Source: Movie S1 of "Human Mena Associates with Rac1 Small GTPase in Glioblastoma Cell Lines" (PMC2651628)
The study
The authors ask whether human Mena (hMena), an Ena/VASP-family regulator of actin assembly, is connected to Rac1, a GTPase involved in forming lamellipodia (thin, flat protrusions of the cell edge). They use live imaging, FRET, siRNA knock-down and Rac activity assays in cultured human cells.

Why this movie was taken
It is the live view of both proteins together. U251MG human glioblastoma cells were co-transfected with mCherry-hMena and CFP-tagged wild-type Rac1, plated on a glass-bottom dish and filmed by confocal microscopy. No siRNA or other treatment is mentioned for this movie. It is a single merged panel. The colour key is not stated; red is most likely mCherry-hMena and green CFP-Rac1, with yellow or orange where both signals are present. Images were taken every 30 s for 15 min (30 frames in the file). No clock or scale bar is visible in the frames supplied.

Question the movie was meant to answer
Where are hMena and Rac1 in a living cell, relative to each other, and does this change over time?

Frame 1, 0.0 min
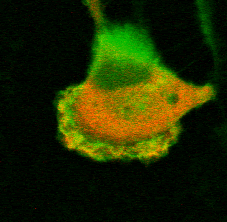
This is a migrating-type glioblastoma cell whose edge advances by actin assembly. In other cells, Rac1 cycles between an inactive GDP-bound form, held in the cytosol by RhoGDI [PMC3679036], and an active GTP-bound form at membranes, where it drives Arp2/3-dependent branching through the WAVE complex. Ena/VASP proteins such as hMena bind growing barbed ends and help filaments elongate despite capping [PMC7239657]. The experiment asks whether the two proteins occupy the same protrusions and move together. CFP-Rac1 reports total Rac1, not its activity.

The cell is already polarised: a broad, scalloped lamellipodium wraps one side, while a narrow process extends from the opposite end and a blunt protrusion projects from one flank. Assuming the likely channel assignment, hMena and Rac1 overlap in patches and folds along the broad front, which suggests ruffling membrane. Folded membrane also stacks signal, so overlap here does not show binding. A dimmer band, probably thin lamella, separates this rim from the cell body, where cytoplasmic hMena dominates. An oval that largely lacks hMena may be the nucleus, but a larger central oval with only mildly reduced hMena and dark spots is a rival candidate. Behind them lies a dome with strong Rac1 and almost no hMena. Thick cytoplasm of this cell should carry both proteins, so the dome may be a Rac1-only neighbour, like the Rac1-only process beyond the flank, or an internal pool that excludes hMena. The two proteins therefore share the front but not the whole field. One frame cannot show whether that front is advancing.

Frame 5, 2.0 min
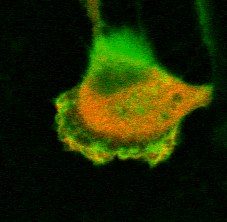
The front is remodelling quickly while gaining little ground: short bursts of protrusion and withdrawal nearly cancel. A notch opened mid-front by 0.5 min, filled by 1.0 min and reopened by 2.0 min, between two lobes that ended slightly farther out. Neighbouring stretches of edge therefore behave independently, probably because local actin assembly shifts in balance with retrograde flow, membrane tension and adhesion.

The folded rim has also become narrower, and the dim lamella behind it has widened, most clearly along the lateral side of the front, where hMena signal falls by about half. Folds have probably flattened or moved out of the focal plane, and the cell body has drawn back slightly there.

hMena and Rac1 stay together in the rim through these changes, but not identically. hMena forms a thin line at the outermost edge in a few short stretches, clearest at 1.0 min, with Rac1-rich patches just behind. Elsewhere Rac1 more often reaches slightly beyond hMena. The short lines would fit hMena at filament tips and Rac1 across the ruffle membrane, although motion between channel scans could mimic them.

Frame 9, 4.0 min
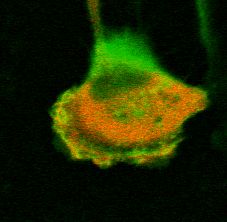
The front has begun to smooth out and move forward while the cell body shifts with it. The mid-front notch was deepest around 3.0 min, then largely filled by 4.0 min as neighbouring lobes merged into a more continuous ruffle. The front edge gains about 3% of the length of the hMena-positive cell. The lateral edge moves out by a similar distance, and hMena-rich cytoplasm now occupies part of the formerly dim lamella there, reversing the body margin's earlier withdrawal. The presumed nucleus also continues to creep forward. Meanwhile the flank protrusion has shortened and blunted, probably because its adhesion weakened and cortical tension pulled it in.

By 4.0 min, faint Rac1-dominant sheets extend beyond the bright ruffle at both corners of the front. They may be new, thin lamellipodia, or flat membrane exposed as the ruffle lifts and moves back. hMena and Rac1 still share the ruffle, but the sheets show no clear hMena border, so hMena leading at the tip is not a consistent pattern, although dim hMena could go undetected.

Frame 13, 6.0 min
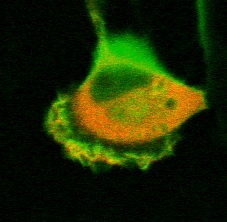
The lateral front protrudes in its largest step so far, pushing out by about 6% of the length of the hMena-positive cell, mostly by 5.5 min, while the cytoplasm behind it withdraws. hMena-rich cytoplasm still fills the lateral lamella at 4.5 min, recedes from 5.0 min and has largely left it by 5.5 min, leaving a smooth-edged cell body behind a widening dim band. The edge can therefore protrude without the cell body following. Actomyosin contraction behind the lamella may be rounding the body. A focal shift probably sharpens this boundary, because the presumed nucleus and the far rear process change appearance at the same time.

The smoother front was temporary: lobes reform, ruffles thicken on the lateral side, and the rim toward the flank thins and draws in. Rac1-dominant sheets appear beyond the rim and are gone or moved within a minute, fitting brief protrusions. hMena and Rac1 still share the ruffles, now as a fine mosaic, with hMena only locally outermost.

The flank protrusion has nearly stopped shortening. A round void near it, already present at the start but faint around 4.0 min, sharpens again by 5.0 min. It excludes both proteins and is probably a vacuole or macropinosome; no uptake from a ruffle is seen.

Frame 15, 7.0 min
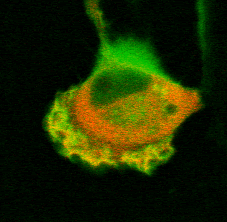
The thin lamella is filling in as the ruffling zone broadens rearward and the cell body comes forward to meet it, reversing the separation seen at 6.0 min. The flank-side rim thickens within 30 s, and by 7.0 min ruffles and hMena-rich cytoplasm nearly meet mid-front, leaving only a narrow dim arc. The outer edge advances as well, most where a lobe extends near the flank, less mid-front and hardly at all toward the lateral corner. Ruffles probably fold and sweep back with retrograde flow, although a focal shift could exaggerate this thickening.

The rear margin and presumed nucleus have both moved toward the front while a faint feature in the background stays put, so the body is really moving forward. The flank protrusion narrows and retracts again, so its arrest at 6.0 min was only a pause.

hMena and Rac1 now overlap more evenly through the thickened ruffles, while faint Rac1-dominant fringes remain outside. Signal-poor pockets ringed by both proteins could be cup-shaped ruffles or simply gaps between folds; none is seen closing.

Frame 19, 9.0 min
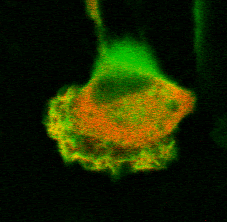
The lamella is clearing again as the ruffle zone thins from behind, so the close contact between ruffles and cell body at 7.0 min was short-lived. hMena-rich cytoplasm first merges almost completely with the front ruffles around 7.5 min. A signal-poor pocket then opens toward the flank side at 8.0 min, and the clearing spreads along the front until 9.0 min. Meanwhile the mid-front edge advances by about 5% of the length of the hMena-positive cell, while the rest of the edge roughly holds. The lamellipodium is therefore protruding, not collapsing, as folds flatten or disperse, or as ruffles swept rearward are absorbed. A focal shift could contribute to the clearing.

The lateral ruffles stay thick and close to the body, again showing regional independence. The flank protrusion rounds up and shortens toward the void, consistent with continued cortical retraction. The rear process thins near the body and loses more than half of its hMena signal there.

hMena and Rac1 thin together into the remaining rim. hMena forms fine lines, one close to the outer edge of the flank-side lobe and others behind dim Rac1-dominant membrane mid-front, where a small projection appears. The two proteins share ruffles, but where they differ at the edge, Rac1 usually lies outside.

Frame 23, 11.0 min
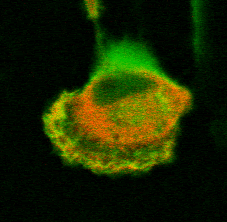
The ruffling front is consolidating into a narrow, nearly continuous rim, and the lateral side now clears as the front did earlier. Lateral ruffles still reach close to the cell body at 10.0 min. A dim lamella then opens behind them by 10.5 min and widens by 11.0 min, while the lateral edge stays put. Local folding has probably eased here too, without loss of the protrusion.

Mid-front, the notch beside the small projection fills by 9.5 min and the edge makes a last small gain by 10.0 min. Lobes briefly return at 10.5 min before the edge smooths. hMena and Rac1 now share fine, roughly parallel lines, perhaps successive folds, with Rac1-dominant membrane still outside in places.

The void fades by 10.0 min and is gone by 10.5 min, leaving Rac1-rich patches nearby; it may have shrunk or left the focal plane. The flank protrusion retracts slightly further. The rear process stays thin near the body while its distal part gains about a quarter in hMena signal and swells, suggesting that cytoplasm is collecting there as the connecting stretch is drawn out.

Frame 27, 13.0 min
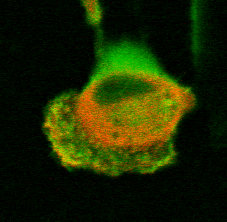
The ruffling front is breaking its consolidated rim back into a broad mosaic, so the smooth state at 11.0 min was another brief phase. By 11.5 min lateral ruffles again fill the lamella up to the cell body, while a dim Rac1-dominant sheet spreads at the flank-side corner. By 12.0 min that corner has become a narrow, pointed rim containing both proteins, with a dark lamella behind it. This gap then refills by 13.0 min, and the mid-front rim fades. Actin-driven folding probably continues with little net advance, since the outer edge barely moves; focus could alter the apparent filling.

hMena and Rac1 concentrate together at both front corners, but patches rich in either one separate behind them. Co-residence is therefore recurrent, not fixed.

The cell body regains a sharper lateral boundary. The flank protrusion stops shortening and re-extends slightly as it narrows to a point, perhaps held by residual adhesion. Small spots excluding both proteins persist in the body, possibly vesicles. The swelling in the rear process grows and creeps bodyward through the interval, with hMena in the stretch nearest the body side of the swelling roughly tripling, suggesting cytoplasm or membrane shifting along it.

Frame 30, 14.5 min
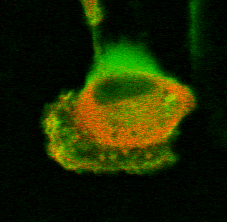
The front reorganises again from a mosaic into a narrow, smooth rim, mostly in the last 30 s. At 13.5 min the lateral ruffle thickens with both proteins while the adjacent front corner draws in. By 14.0 min the lamella begins to clear as a mid-front lobe peaks. By 14.5 min that lobe has withdrawn and the corner has filled out, so local gain and loss straighten the edge with little net advance.

hMena and Rac1 run together along this rim in fine parallel lines, probably folds, with a dim Rac1-dominant fringe still outside. In the cleared lamella, a row of small spots carries both proteins. They could be young adhesions, where Ena/VASP proteins gather in other cells, or vesicles or ruffle remnants; one frame cannot decide.

The flank protrusion loses its point and rounds off without shortening, perhaps as a last attachment releases. Over the movie, the two proteins repeatedly share remodelling ruffles and the cell body stays hMena-rich. The rear dome keeps strong Rac1 with almost no hMena, so it may belong to a neighbouring Rac1-only cell.

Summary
This glioblastoma cell keeps a persistently polarised but unstable front, probably because local actin assembly repeatedly competes with retrograde flow, tension and changing adhesion. Ruffles share hMena and Rac1 from 0 min. Notches open and fill until about 4.0 min, and the rim separates from the cell body by 6.0 min. Ruffles thicken across the lamella at 7.0 min, clear from the front by 9.0 min and consolidate into a nearly continuous rim by 11.0 min. They spread again by 13.0 min, then narrow to a smooth rim at 14.5 min.

Individual bursts nearly cancel, but beneath them the front gains about a tenth of the cell's length by 10 min and then stalls. The lateral side makes most of its gain between 4.0 and 6.5 min, the mid-front about half of its gain after 7.0 min. The rear margin follows by a similar distance while a faint background feature stays fixed, so this is cell movement, not drift. The flank protrusion shortens until about 11 min, then re-extends slightly. The rear process loses most of its hMena signal near the body while its distal part swells. Contraction and detachment therefore probably accompany frontal remodelling. Focal shifts may exaggerate the thickening and clearing.

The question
Partly answered. If the channel assignment is right, hMena and Rac1 share the ruffling front throughout, and their common zone narrows, broadens and moves with the membrane (0, 7.0, 11.0 and 14.5 min). Their fine patterns inside the front correlate in every frame (0.57–0.86). Comparing hMena with Rac1 three minutes later gives only about 0.1 on average, partly because the edge has moved. The authors' co-variation view of the same cell (Movie S2) scores the ruffles highest and the cytoplasm moderately, but the outer fringe and rear negatively. hMena dominates the cell-body cytoplasm. At the margin, Rac1 more often reaches slightly beyond hMena, and hMena is outermost only in rare short stretches. Faint hMena is clipped to black in this display, but that alone does not explain the fringe, because equally dim Rac1 regions of the lamella carry about twice as much hMena.

The overlap is therefore regional and recurrent. The movie cannot show binding, Rac1 activity or which protein acts first. Folded membrane concentrates both signals, and there is no membrane or volume marker or control to correct for this.

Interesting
1. hMena and Rac1 form a row of spots in the cleared lamella at 14.5 min. These could be nascent adhesions, vesicles or ruffle remnants. The spots are clear, but their identity is uncertain. Paxillin labelling with TIRF, plus a membrane or endocytic marker, would separate these options.

2. The rear dome stays Rac1-rich with almost no hMena while the front ruffles. Its hMena-to-Rac1 ratio is as low as in the Rac1-only process beyond the flank, and hMena outlines a separate rear margin in front of it. It may therefore be a neighbouring cell that expresses only CFP-Rac1; an internal Rac1 pool that excludes hMena is also possible, but ordinary thick cytoplasm is unlikely. Its Rac1 signal is near the display limit, so its level cannot be read. Z-stacks with a membrane dye and a nuclear stain would decide.

3. A Rac1-positive, hMena-poor process beyond the flank seems faintly connected to the flank protrusion at 0 min, and thin filaments join it to the cell's side early on. It shifts in the same direction as the retracting tip through 7.0 min, while a background feature stays put. Drift is therefore unlikely, and it could be a neighbour's process tethered to this cell; coincidence remains possible. A wider field with a membrane dye, followed by laser cutting and recoil measurement, would test tension.

